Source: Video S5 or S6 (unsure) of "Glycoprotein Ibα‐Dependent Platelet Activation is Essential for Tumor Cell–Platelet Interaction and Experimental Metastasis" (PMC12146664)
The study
The authors inject B16F10 mouse melanoma cells into the blood of mice and ask what the platelet receptor GPIbα, its cytoplasmic tail and the kinase PKCα do in how platelets and tumour cells meet and in lung metastasis.

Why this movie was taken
It belongs to a set of spinning disk intravital films of the lung of live mice. If it is S5 or S6, the mouse is wild type, given DMSO (control) or Gö6983 (a pan-PKC inhibitor) intravenously 10 min before the tumour cells, and filmed 6 h after their injection. Other films in the set use other genotypes or 5 min after injection. Red is platelet (thrombus) signal; green is presumably the GFP-labelled B16F10 cells; the faint purple-grey signal is not explained. Single panel. The printed clock runs from 0 to about 4 min 57 s, with 100 frames about 3 s apart. Scale bar 10 µm.

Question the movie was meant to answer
Where are platelets relative to tumour cells in the lung, and does this change during the recording?

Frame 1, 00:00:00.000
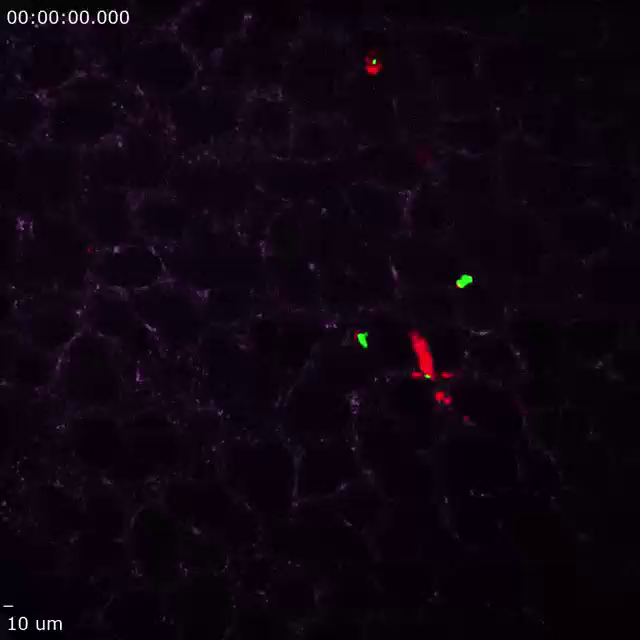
The lung's capillaries wrap around air sacs in a dense mesh and carry nearly all the blood the right heart pumps out, so tumour cells injected into a vein usually lodge here first. In other work, platelets bind such cells within minutes, through receptors including GPIbα, and can shield them from shear and immune attack or help them stay in the vessel; PKC signalling supports platelet activation and aggregate growth. The experiment asks how closely platelets stay with tumour cells, and whether that association holds over five minutes; the treatment here is not certain.

The faint unexplained signal traces rounded meshes of alveolar size, so it probably marks septal walls around dark airspaces. Few tumour cells are in view, and their platelet cover is uneven. Two presumed B16F10 cells, roughly 15 µm across, carry only a small platelet patch at one edge. Near the top of the field, platelets largely surround a small tumour signal, either a fragment or the tip of a cell mostly out of focus. The largest platelet mass is a rod about 50 µm long, its shape suggesting a thrombus moulded by a small vessel, with a speck of tumour signal at one end and smaller clumps continuing its line. One frame cannot show whether flow persists there; the thin sideways streaks could be breathing motion.

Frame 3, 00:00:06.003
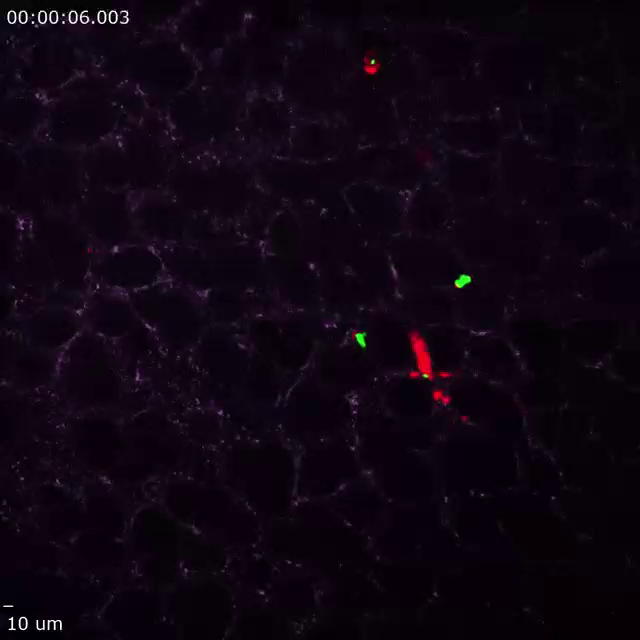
The platelet aggregates and tumour cells stay attached over these six seconds, shifting together as a held group. Both larger tumour cells, the platelet-wrapped tumour signal and the rod-shaped platelet mass move by about 2 µm in the same direction, all in the second half of the interval, keeping their spacing and shape. A cell crawling or a clot carried by blood would move relative to its neighbours, so small residual motion from breathing or heartbeat is likelier. The extra septal outlines appearing at the same time come mainly from the video recording gaining detail after its blocky first frames, so they say little about focus or the walls.

The platelet rod neither lengthens nor sheds visible pieces, as expected of an aggregate already consolidated and held in its vessel. The side streaks at its end keep their shape and travel with it, so breathing blur now seems less likely; they may be platelet material in side branches, or an image artefact.

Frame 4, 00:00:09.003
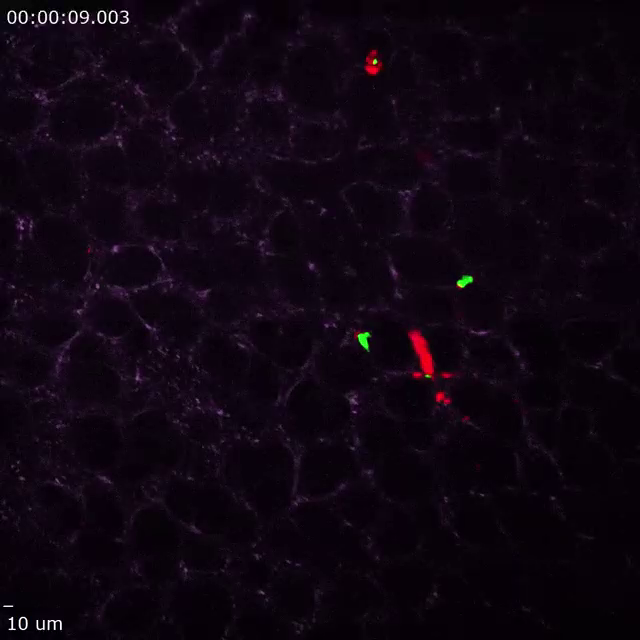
The tumour cells and their platelets remain associated over these three seconds, with no sign of a cell breaking free or of a platelet joining them. Both larger B16F10 cells keep their small edge patch of platelets and swing back by about 2–3 µm, opposite to the shift of the previous seconds; the platelet clumps follow by about 1.5 µm. A back-and-forth swing shared by structures in separate vessels argues against crawling or flow and for breathing or heartbeat. The nearby septal outlines barely move, however, so the wall signal may have been captured at a different moment of the breath.

Platelet signal now encircles the small tumour signal near the top more completely, the rod's upper end looks fuller and the clumps beyond its lower end shrink slightly. One tumour cell also looks more tapered. Melanoma cells usually remodel over minutes, so a changed optical section is likelier than platelet recruitment, shedding or active deformation.

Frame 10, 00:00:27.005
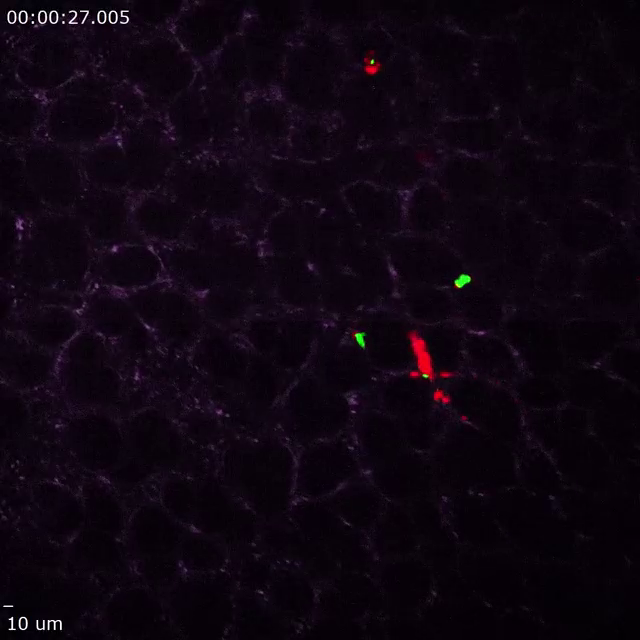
The tumour cells and tumour-associated platelets stay lodged together for another 18 seconds, and the small changes noted earlier prove reversible. The tapered B16F10 cell narrows and broadens again between successive frames, and the platelet signal around the small tumour fragment closes into a ring, then sits mostly to one side. The cells and clumps also drift back and forth by a few micrometres together. A melanoma cell is unlikely to remodel and recover in three seconds, so breathing is probably carrying each structure through slightly different optical sections.

The rod-shaped platelet mass keeps its place, the tumour speck at its end and the clumps beyond it; only its upper end looks thinner. Far from the tumour cells, though, one compact platelet speck that had sat where septa meet since the start is gone at 0:21, in a single three-second step, while the walls around it stay equally clear. A loss of focus should have dimmed those walls too, so this was probably a platelet, or a few, held briefly in a capillary and released. Platelets on the tumour cells thus look settled, whereas contacts elsewhere can be short.

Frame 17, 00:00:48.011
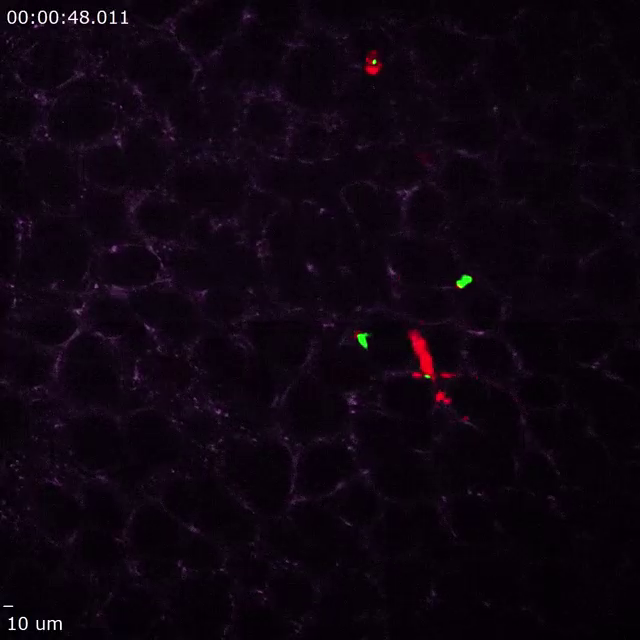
The tumour cells and platelet aggregates remain arrested through another 21 seconds, with no visible detachment or lasting platelet gain. The two larger B16F10 cells, each with only a small edge patch of platelets, hold as firmly as the heavily covered tumour signal near the top. Over this short window, then, extensive platelet cover is not needed for retention; a tight fit in the capillary and adhesion to endothelium probably contribute, though platelets above or below the optical section could be missed. The ring around the small tumour signal reappears and the rod's upper end looks fuller again, both within the earlier breathing-related variation of about 2 µm.

A faint, diffuse platelet patch above the larger tumour cells also persists, without detectable tumour signal, so it may be a deposit out of focus. Tiny platelet-channel specks differ between frames; they could be single passing platelets or noise, leaving flow unresolved.

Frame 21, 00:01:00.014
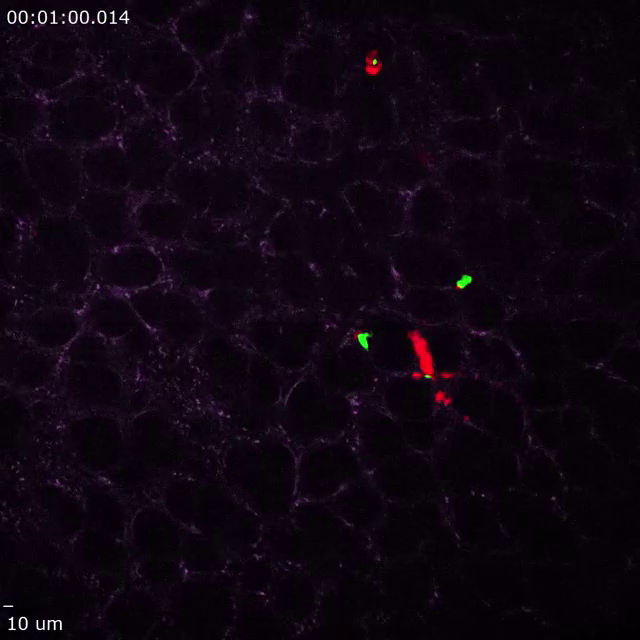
The platelets and tumour cells make no lasting change over these 12 seconds: no cell detaches, the rod neither lengthens nor sheds visible pieces, and each larger B16F10 cell keeps its small edge patch. The cell nearer the rod looks thinner for a single frame and then regains its width, again more like a shifting optical section than the cell remodelling.

The alveolar walls are now crisper, and several shift by about 2–4 µm in the same direction as the smaller movement of the cells and platelets. Walls and arrested cells therefore do seem to share tissue motion, probably breathing, which eases the doubt raised at 9 seconds. The sharper walls also show one streak at the rod's tumour-bearing end continuing the line of a faint septum. That favours platelets in a septal side branch, though an artefact is not excluded.

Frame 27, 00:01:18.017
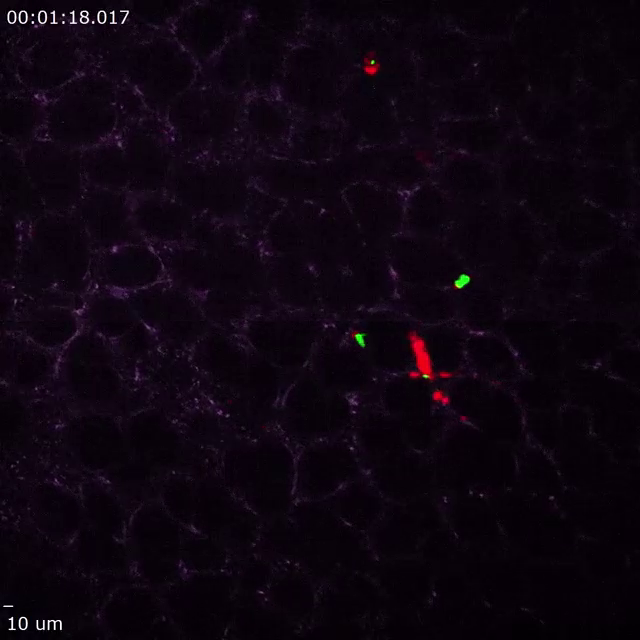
The tumour cells and their platelets stay put through another 18 seconds, and the variation among them looks increasingly like one shared rhythm. The B16F10 cell nearer the rod narrows and refills several times, sometimes in alternate frames, and the rod's upper end tends to thin and thicken with it. Two structures in separate places would hardly remodel in step on that timescale, so breathing, sampled only every three seconds, probably tilts or lifts both through the focal plane. The cells, clumps and nearby septa end about 1–3 µm displaced in the same direction, and the small tumour signal's platelet ring opens to one side again.

No cell detaches. Well away from them, a compact platelet speck appears on a septum at 1:06 and is still there at 1:18, with the wall beside it visible before and after. It probably marks a platelet newly caught in a capillary, so platelets still reach this tissue even though the large masses do not change. Their stability does not reveal the treatment: PKC inhibition could alter how many platelets join or how firmly they pack, yet leave a consolidated aggregate unchanged over a minute. Comparison with the other films would be needed.

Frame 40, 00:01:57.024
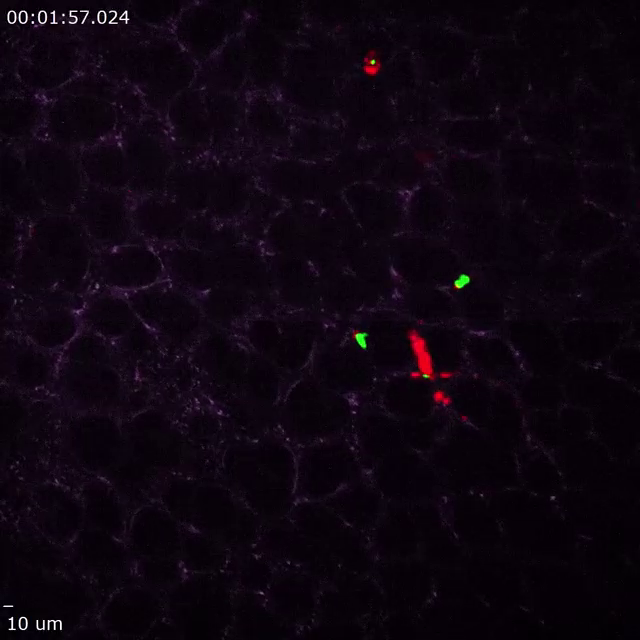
The arrested tumour cells and platelets hold their arrangement for another 39 seconds. The B16F10 cell nearer the rod is broader than at 1:18, but only within its earlier range, and the platelet ring around the small tumour signal has closed again; neither suggests lasting growth or recruitment. Both larger cells keep their edge patches, and the rod and the clumps beyond it stay aligned.

The rod's stability could mean that its surface no longer captures platelets. Equally, it may block its vessel so that few fresh platelets reach it. Without a plasma or red-cell marker, the movie cannot separate these possibilities. Other capillaries do exchange platelets: the speck that stopped on a septum at 1:06 is gone at 1:33, after about 25 seconds, while its wall stays in view, so brief holding and release is likelier than focus.

A faint platelet speck just beyond the rod's upper end, only intermittent before, is present in almost every frame from 1:24 in nearly the same place. It could be a platelet that has stopped there or stationary material near the limit of focus.

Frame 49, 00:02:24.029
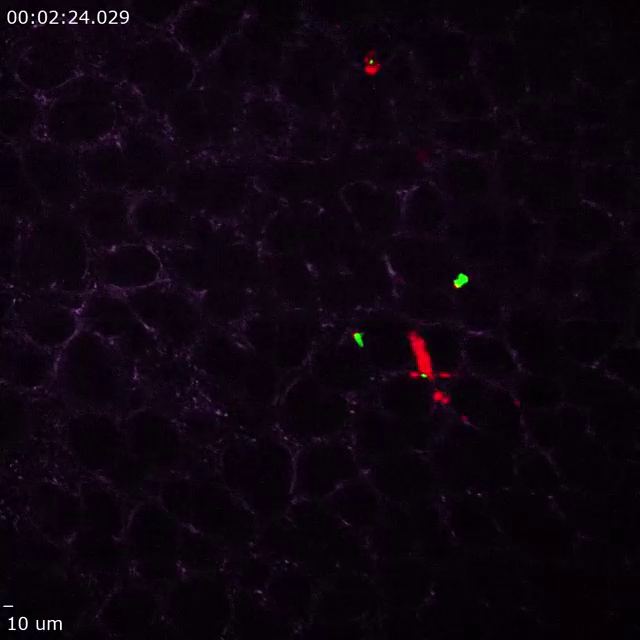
The platelets and tumour cells keep their arrangement for another 27 seconds: neither larger B16F10 cell detaches, and their edge patches, the rod and the clumps beyond it remain. The cell nearer the rod narrows over the last few frames, within its earlier range, and both cells shift by about 1–3 µm in the same direction, as breathing would produce. The other larger cell is changing differently: its waist blurs and it has become slightly shorter than in the first minute without rebounding, so slow rounding or turning is possible. The rod's upper end does not thin along with the neighbouring cell this time, so the rhythm described at 1:18 is looser; breathing may tilt the two structures differently.

Platelets do seem to settle on septa nearby. A compact speck appears on the septum beyond the rod at 2:00, is brightest from 2:09 and stays to 2:24, although that wall was already in view without it. A second deposit, beside a septal streak between the two larger cells, also becomes clear from about 2:00. Wall contrast does not rise with either, so newly held platelets are likelier than improved focus, though neither site has detectable tumour signal.

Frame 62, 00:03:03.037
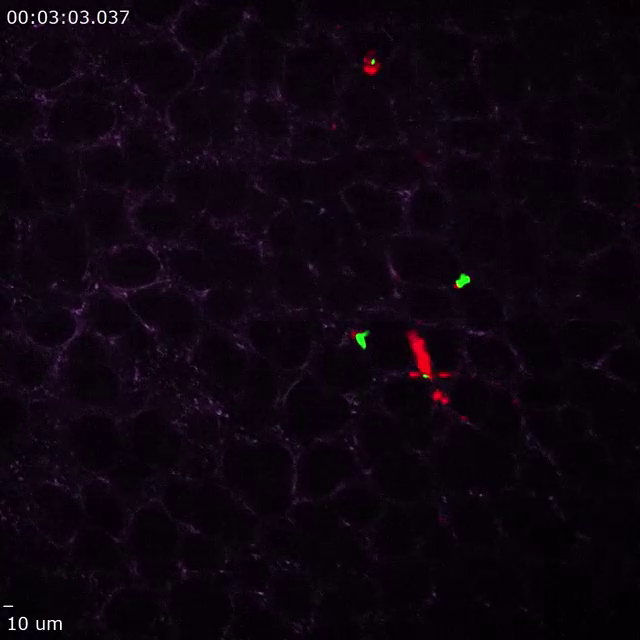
The tumour cells and platelets remain together for another 39 seconds, although the platelet patch beside the B16F10 cell nearer the rod looks clearly more exposed than at 2:24. Peeling away is unlikely, because all the tumour signals, including the specks at the rod and near the top, shift about 2 µm one way while the platelet rod, clumps and ring shift slightly the other. Separate vessels would hardly pull cells and platelets apart in step, so the two labels were probably captured at different moments of the breath. That offset limits what fine overlap says about contact. The side lobe on this cell, toward the rod, shrinks and returns within seconds, which favours a changing optical section over steady protrusion, though brief blebbing is possible.

The other larger cell shows a slower, one-way change: its long axis is now about 16 µm, against 17.5 µm in the first minute, and more of its edge patch shows. Breathing would reverse, so the cell may be rounding up or turning.

Away from the tumour cells, platelets keep stopping on septa. A deposit appears on one wall from 2:42 and a bright compact speck on another at 2:48; both are still there at 3:03, and the speck on the septum beyond the rod persists.

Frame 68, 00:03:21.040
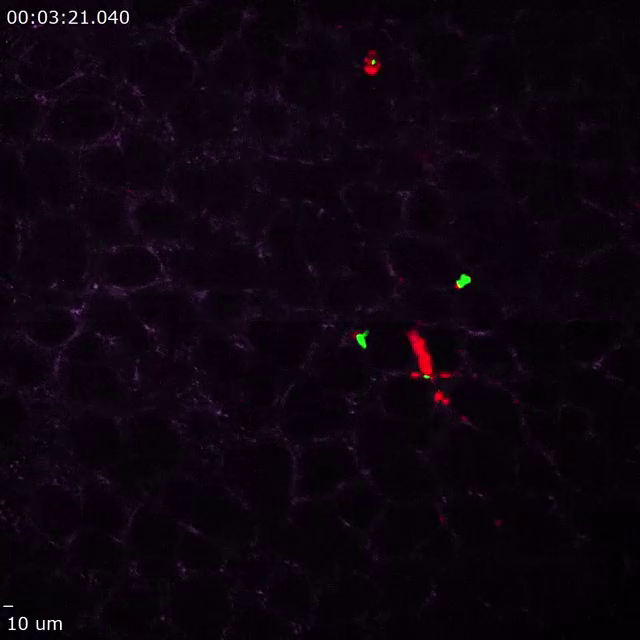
The tumour cells and platelets stay arrested together for another 18 seconds, and the apparent separation seen at 3:03 partly reverses. The rod, the clumps beyond it and the edge patches move about 1 µm toward where they sat before, while the B16F10 cells barely shift, so the patch beside the cell nearer the rod is less exposed again. Platelets peeling off a cell would be unlikely to return in step across separate vessels, which supports breathing captured at different moments for the two labels. The small platelet deposit between the larger cells now lies a few micrometres off its septal streak, probably for the same reason rather than by crossing the wall. The side lobe on the cell nearer the rod shrinks near 3:15 and returns within seconds, again without net extension.

Elsewhere, platelets come and go. The bright speck that stopped on a septum at 2:48 is gone at 3:09, after about 20 seconds, with its walls still in view, and another appears at 3:06 on a septum far beyond the rod and is still held at 3:21. Capillaries away from any visible tumour signal are therefore probably still catching and releasing single platelets or very small clumps.

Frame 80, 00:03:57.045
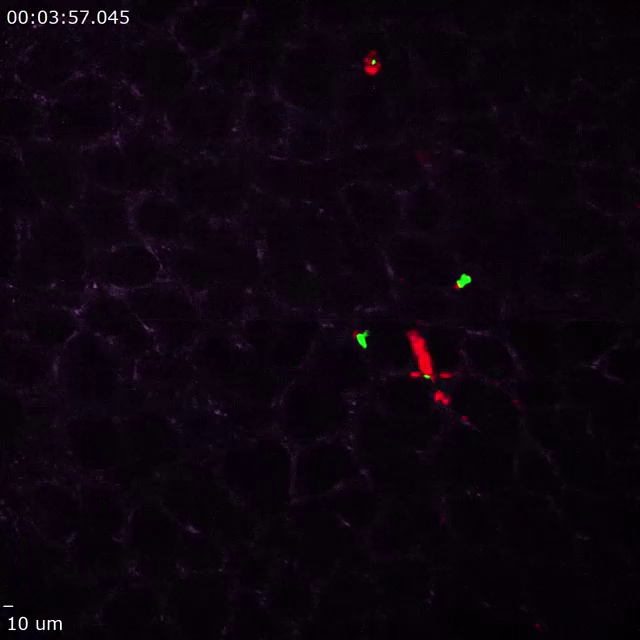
The platelets and tumour cells stay arrested together for another 36 seconds, with no detachment and no growth of the large aggregates. Both larger B16F10 cells keep their edge patches, and the rod, its tumour speck and the clumps beyond it hold their arrangement to within about a micrometre. The side lobe on the cell nearer the rod narrows near 3:45 and is back by 3:51, so there is still no sustained protrusion.

The compact platelet speck that stopped on a distant septum at 3:06 stays in place until 3:45 and is gone by 3:48. A platelet carried freely by capillary blood would not remain there for some 40 seconds, so it was held and then most likely released: the nearest wall remnants are still visible at 3:48, and the general fading of the walls comes only at 3:57. As it leaves, another speck settles on a different septum. Such stays of tens of seconds suggest weak or short-lived attachment, unlike the platelets fixed to the tumour cells. The diffuse platelet patch above the larger cells becomes clearer, which may be focus or slow deposition.

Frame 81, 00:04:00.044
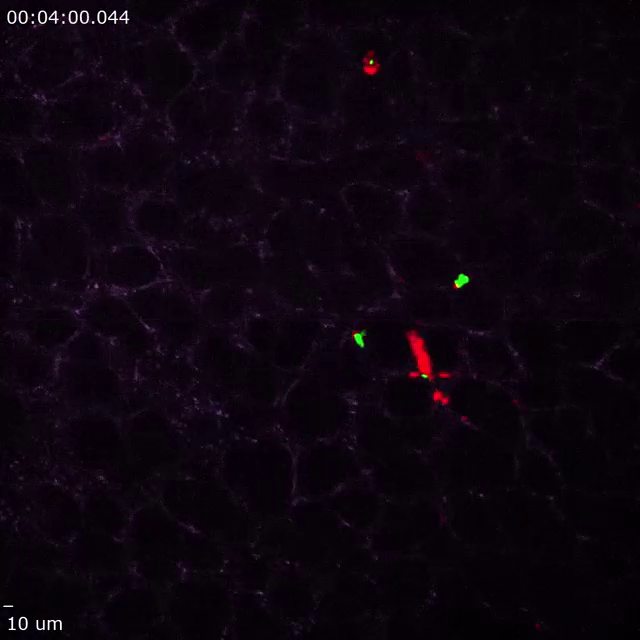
The platelets and tumour cells remain arrested together over these three seconds, with no detachment and no growth of the rod. The alveolar walls regain their clarity almost at once, so their fading at 3:57 was a reversible focus change, probably from breathing. Such a dip dims walls across the tissue and lasts one frame, unlike the loss of the distant platelet speck at 3:48, which happened with walls in view and has not reversed.

Both larger B16F10 cells and the tumour speck at the rod shift by about 2–3 µm in one direction, while the platelet masses move the same way by only about 1 µm. The patch beside the cell nearer the rod is therefore a little less exposed, again without evidence of recruitment. The small deposit between the larger cells looks broader and adjoins its septum again, which fits material fixed in the wall's capillaries. A faint platelet speck also appears beside a distant septum; arrival is possible, but with the walls sharpening too, focus is likelier.

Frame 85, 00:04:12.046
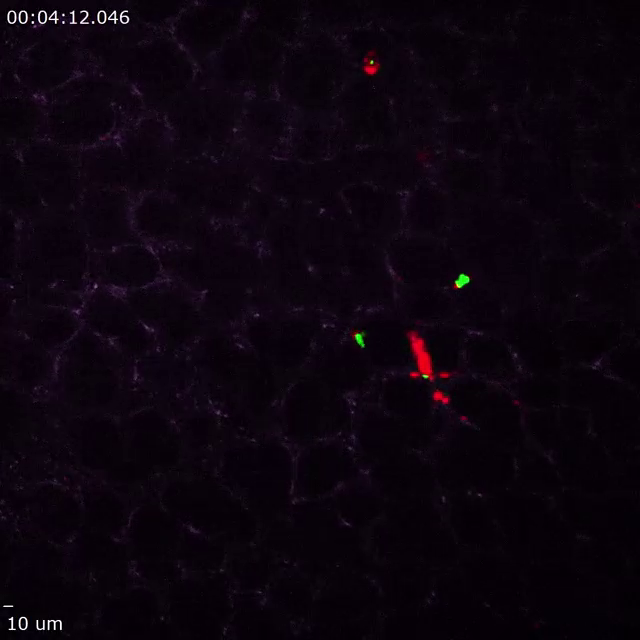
The platelets and tumour cells stay arrested together for another 12 seconds, and the clearest change in them again looks optical. The B16F10 cell nearer the rod alternates between broad and narrow outlines from frame to frame, is broad with a distinct side lobe at 4:09, then is at its narrowest by 4:12 as its lobe dims. Several nearby septal walls fade over the same three seconds. Retraction of the cell would not dim neighbouring walls, so the tissue probably shifted in focus. The rod and the clumps beyond it keep their spacing. The speck on the septum beyond the rod, there since about 2:00, remains, so this platelet material is held far longer than the brief stops elsewhere, and another speck appears on a distant septum at 4:09.

The two tiny tumour signals, at the rod's end and inside the platelet ring, also persist. In other work, melanoma cells arrested in lung shed cytoplasmic fragments within hours. These signals could be such fragments held by platelets, or the edges of whole cells lying mostly out of focus; a depth stack would be needed to tell.

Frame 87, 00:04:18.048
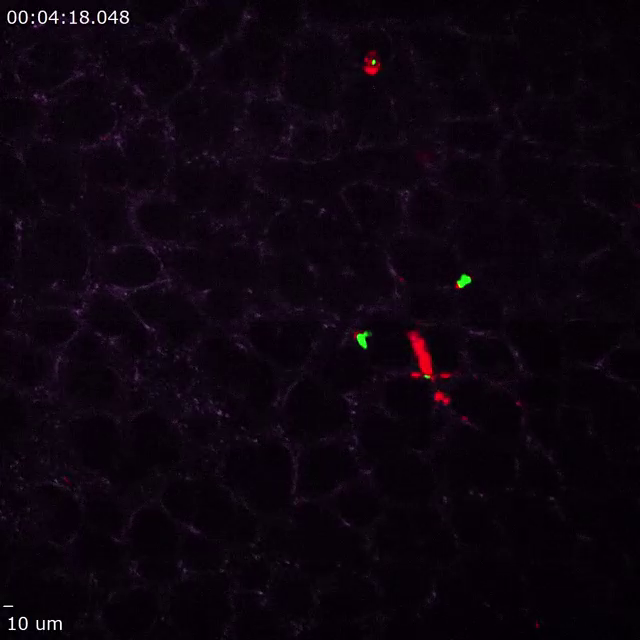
The B16F10 cell nearer the rod regains its width and side lobe within six seconds, so the narrowing at 4:12 was again reversible. The lobe is faint at 4:15 and distinct by 4:18, on the same side as before, while the cell body broadens with it. New blebs would be expected to form at varying sites. A lobe that keeps returning in one place is more likely a fixed part of the cell, perhaps pushed into a neighbouring capillary branch, that breathing carries through the focal plane.

Both larger cells and the two tiny tumour signals shift about 2 µm one way, whereas the rod and the clumps beyond it move less, the same label offset as before. Both edge patches remain, and the platelet ring looks fuller, within its earlier range. The deposit between the larger cells is sharper and sits off its septal streak again, which fits refocusing and offset rather than recruitment or crossing of the wall.

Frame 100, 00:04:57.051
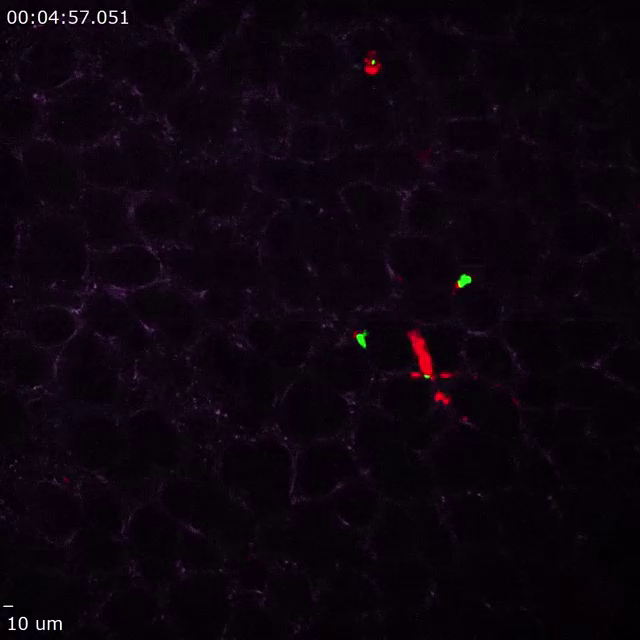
The platelets and tumour cells end the recording still lodged together, with no detachment. Over these 39 seconds the B16F10 cell nearer the rod narrows by 4:36, broadens by 4:45 and narrows again, its side lobe still on the same side, as expected if breathing carries a fixed shape through focus. The rod and the clumps beyond it keep their arrangement. On distant septa, one platelet speck leaves at 4:30 and another, seen since 4:09, is still there at the end.

The other larger cell has changed more durably. Its long axis is now about 15.5 µm, against 17.5 µm at the start, and the exposed part of its edge patch has roughly doubled. Slow rounding or turning of the cell could uncover platelets already there; a few platelets may also have joined. In the last frame a faint tail trails from this patch, and without later frames its origin is open.

Across five minutes, then, the platelet rod and the cover of the other tumour signals stay nearly constant, while brief platelet stops continue away from them. Most attachment was probably settled before filming, so any effect of PKC would have to be judged by comparing films.

